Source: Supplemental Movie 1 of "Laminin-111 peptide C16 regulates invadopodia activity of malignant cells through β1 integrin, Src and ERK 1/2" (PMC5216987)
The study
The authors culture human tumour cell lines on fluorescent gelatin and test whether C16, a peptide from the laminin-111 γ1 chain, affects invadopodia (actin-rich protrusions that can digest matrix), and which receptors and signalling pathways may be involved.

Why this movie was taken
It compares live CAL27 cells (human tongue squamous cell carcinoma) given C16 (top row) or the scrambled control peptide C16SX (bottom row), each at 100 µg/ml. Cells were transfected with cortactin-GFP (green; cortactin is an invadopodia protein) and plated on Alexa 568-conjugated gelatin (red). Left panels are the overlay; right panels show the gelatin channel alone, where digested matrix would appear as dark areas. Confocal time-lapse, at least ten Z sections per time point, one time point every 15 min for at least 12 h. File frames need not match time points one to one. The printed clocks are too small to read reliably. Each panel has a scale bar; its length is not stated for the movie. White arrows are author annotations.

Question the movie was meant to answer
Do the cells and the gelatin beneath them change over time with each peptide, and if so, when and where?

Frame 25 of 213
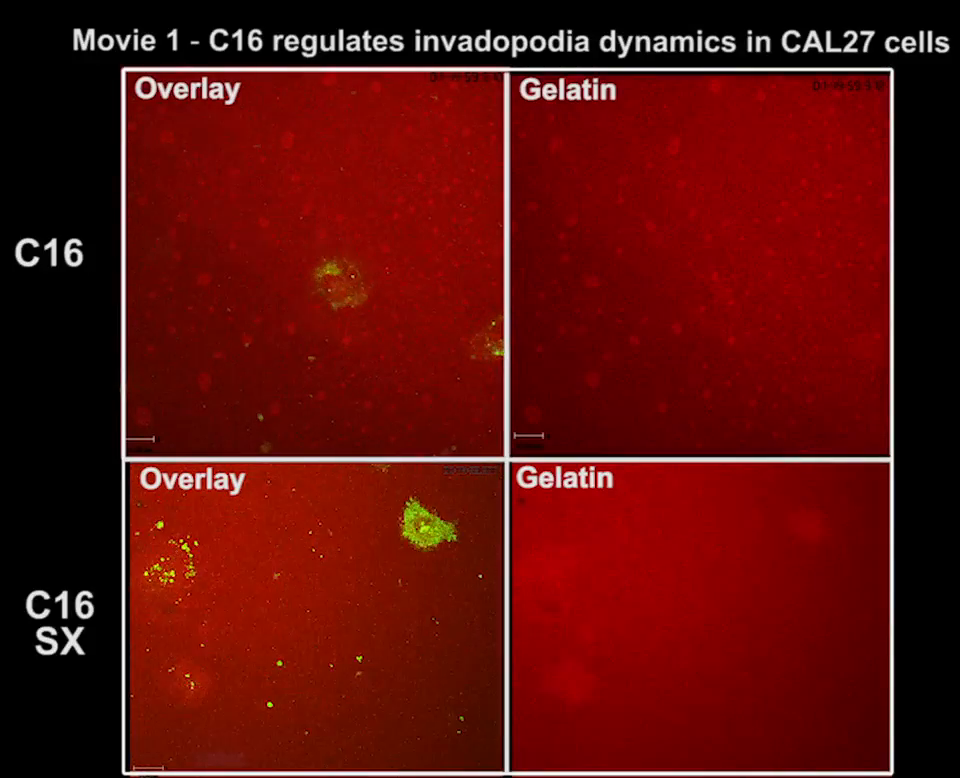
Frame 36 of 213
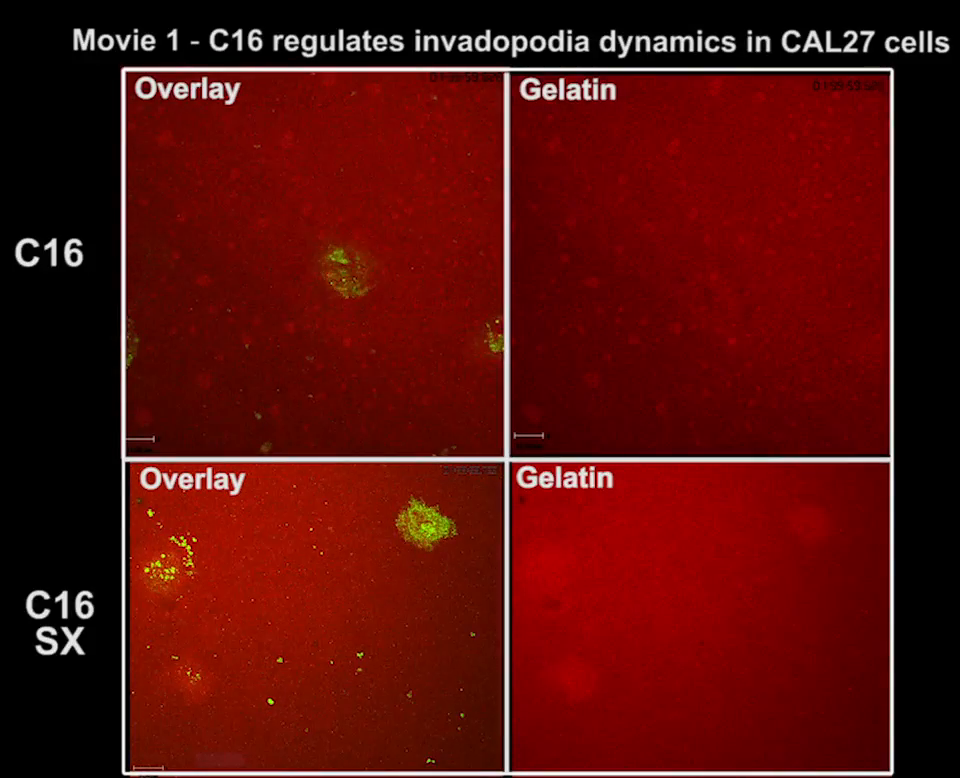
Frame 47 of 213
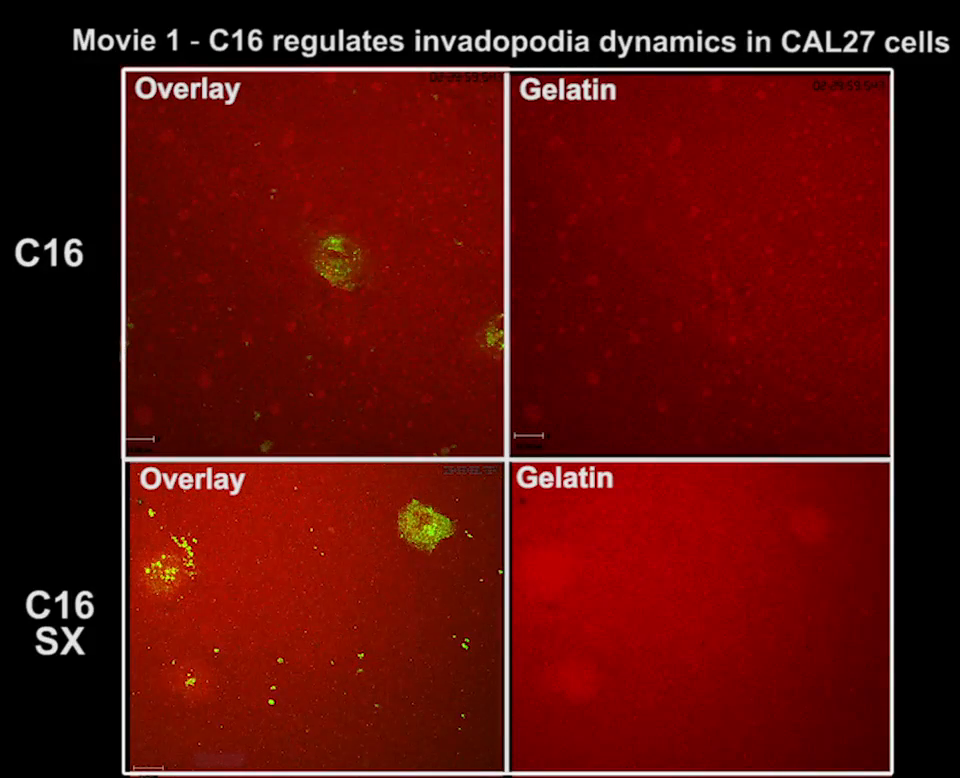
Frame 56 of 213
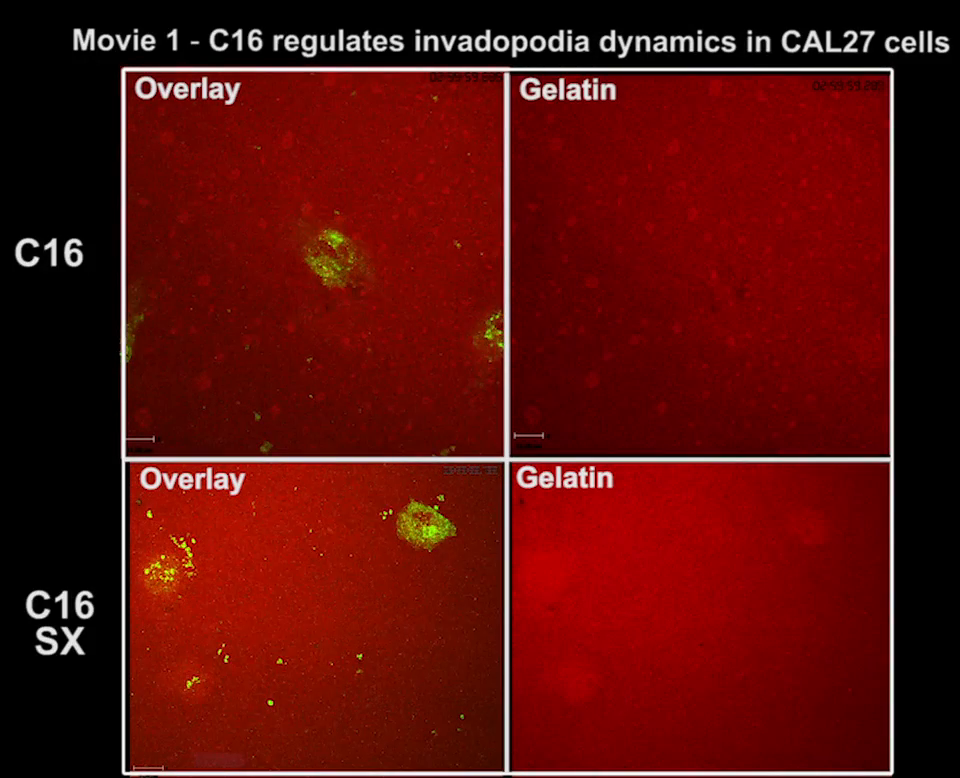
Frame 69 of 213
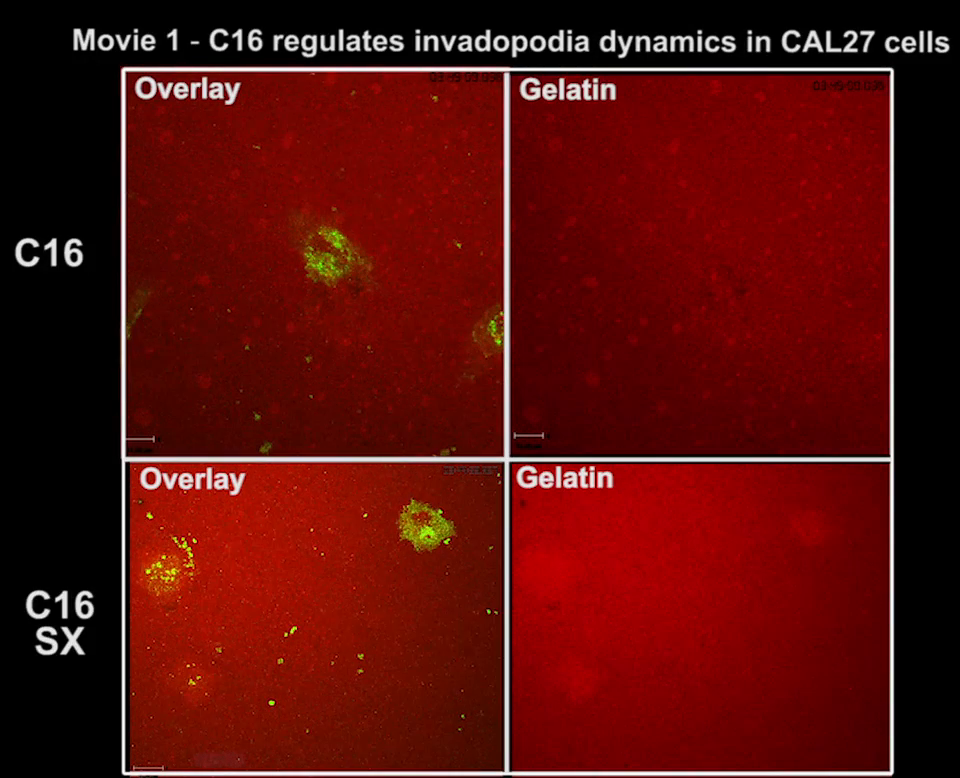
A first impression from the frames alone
Migration stalls as matrix loss becomes distinct, and the protrusive end later reverses. Seen: for about 3 h the cell moves upward with a cortactin patch at its leading side. Net travel then nearly stops as the flecks become distinct. By about frame 91 the active cortactin-rimmed lobes are at the opposite, former rear end, and by 170-176 the body shifts slightly back that way while the upper tip holds. Inference: a switch from migrating to degrading, with polarity turning toward the modified matrix. Loss might cause the reversal, result from the stall, or be unrelated.

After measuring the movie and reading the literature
Cancer cell stops, digests matrix, then edges back
One peptide-treated tongue-cancer cell travelled almost one cell width in three hours, stopped and spread as the first specks of gelatin loss appeared at its rear, and hours later edged back that way, but this full sequence was seen in only one cell and nothing here shows that digestion caused the stop or the turn.

What is missing comes first: no panel blocks proteases or offers pre-digested gelatin, and only one cell shows the whole sequence. Cause is therefore untested.

What is seen in that one C16-treated tongue-cancer cell is real. The movie has 50 time points 15 minutes apart and drifts by no more than 3 px. The cell moved 50 px in three hours, 0.8 of its own width, then 11 px net in the next three; the break is at 3.1 h. The nucleus agrees: net speed fell from 29.5 to 1.0 px per hour. Gelatin loss began at 2.5-3.5 h by the rear, was distinct near 6 h and kept growing, far above off-cell noise. Cortactin-rimmed lobes worked at the former rear from about 5 h, and at 9.25-10.25 h the nucleus itself moved back while the upper tip held.

The stop coincided with a doubling of spread area and with movement of the bright cortactin patch towards the rear, when loss was barely detectable. Substantial loss thus cannot explain the stop. Whether the patch moved before the very first flecks depends on how it is defined, so I withdraw that order. Protrusions showed no consistent preference for digested gelatin: newly covered area was darker than its surroundings in 9 of 17 windows, and the final lobes crossed intact gelatin.

The simplest account is a freshly plated cell (3-6 h) settling and digesting where it stays. Both tracked CAL27 cells without loss, one with the control peptide and one MEK-inhibited, barely moved, so immobility does not need loss. But they were slow throughout and do not test stopping. All five C16 panels without inhibition have dark gelatin, and one of five shows the back-shift; two of the others could not be tracked well. An HT1080 cell lost much gelatin without an earlier run. Dwell alone also fails, as the starting footprint never darkened.

Figure 3A shows this cell at four times, but the time-course plots in Figures 3-6 give only digested area. Slowing during invadopodia activity is already known from 45 melanoma cells (PMC10006204). What is left as new is a late change of active end in one cell.

Verdict: observation confirmed, n = 1; a migrating-to-degrading switch is possible; reversal caused by matrix loss is unsupported.

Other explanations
(1) Coordinated switch from migrating to degrading: 30%. For: stall and first flecks within about 0.5 h in 1 of 1 cell; slower migration during invadopodia activity published for 45 melanoma cells (PMC10006204). Against: spreading happened at the same time; the published fall is small (0.232 to 0.180 um/min) and recovers; no second clean case in 4 movies.
(2) Matrix loss causes the reversal or attracts protrusion: 8%. Test run with arrow pixels masked: newly covered area was darker than the surrounding ring in 9 of 17 half-hour windows, and had a higher dark fraction in 6 of 17, so no consistent preference. For: strong single windows at 5, 8 and 10 h (0.111, 0.365, 0.263 dark against 0.013-0.044). Against: final bottom lobes at 10.5-11.5 h covered intact gelatin (N 1.05-1.08 against 1.03), and the body left the growing upper patch. Windows from one cell are not independent.
(3) Drift, focus or display artefact: 5%. For: brightness varies and green rises, so thin edges are traced better late and the area growth may be overstated. Against: drift at most 3 px; the nucleus shows both stall and back-shift.
The remainder is unrelated random motility changes.

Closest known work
PMC10006204 (opened by keyword passages), nearest: A375 melanoma on fluorescent gelatin, nucleus tracked, slower during invadopodia activity (0.232 to 0.180 um/min, then 0.222; n=45). Same: slowing with degradation. Differs: no C16, speed recovers, no reversal in passages read. It cites Pourfarhangi 2018 (Biophys J) for breast carcinoma; I searched and could not open that paper. PMC4227649 (opened by keyword): in mouse mammary tumours only slow cells have invadopodia; populations, not one cell switching. PMC5660204 (opened by keyword): MMP activity supports spreading and motility in MDA-MB-231 and HT1080. PMC6015082 (abstract only): MT1-MMP stores ahead of the nucleus in confined cells. Left as new: a late front-to-rear change and small nuclear back-shift in one C16-treated CAL27 cell; no print report found in 10 or fewer searches, which is a limited search.

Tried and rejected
Withdrawn from my first draft: that the cortactin patch clearly flipped before loss began; a stricter patch definition moves the crossing from 2.75 to 3.75 h, after the first flecks. Replaced: the protrusion test without arrow masking by the masked one; same conclusion. Drift, noise as source of dark area, repeated frames, and outline growth imitating the back-shift (nucleus moves) rejected. Dwell alone explaining loss rejected. Dark area as permanent digestion is not secure in every movie: in Movie 3 gelatin was dark from frame 1 and in Movie 4 methanol it peaked at 904 px and fell to 363-423 px as the cell shrank, so shading by the cell may contribute there; in the main movie the early flecks lay partly outside the outline. In Movie 5 methanol the dark area rose from 328 to 3,823 px in an HT1080 cell that moved little from the start (16, 2, 4 px net in the first three quarters), so loss can also grow without a preceding stall. Movie 5 U0126 rose only to 179 px (off-cell equivalent 123). First drift script failed and was rerun. Micrometres not given: the movie bar (about 30 px) has no readable label.

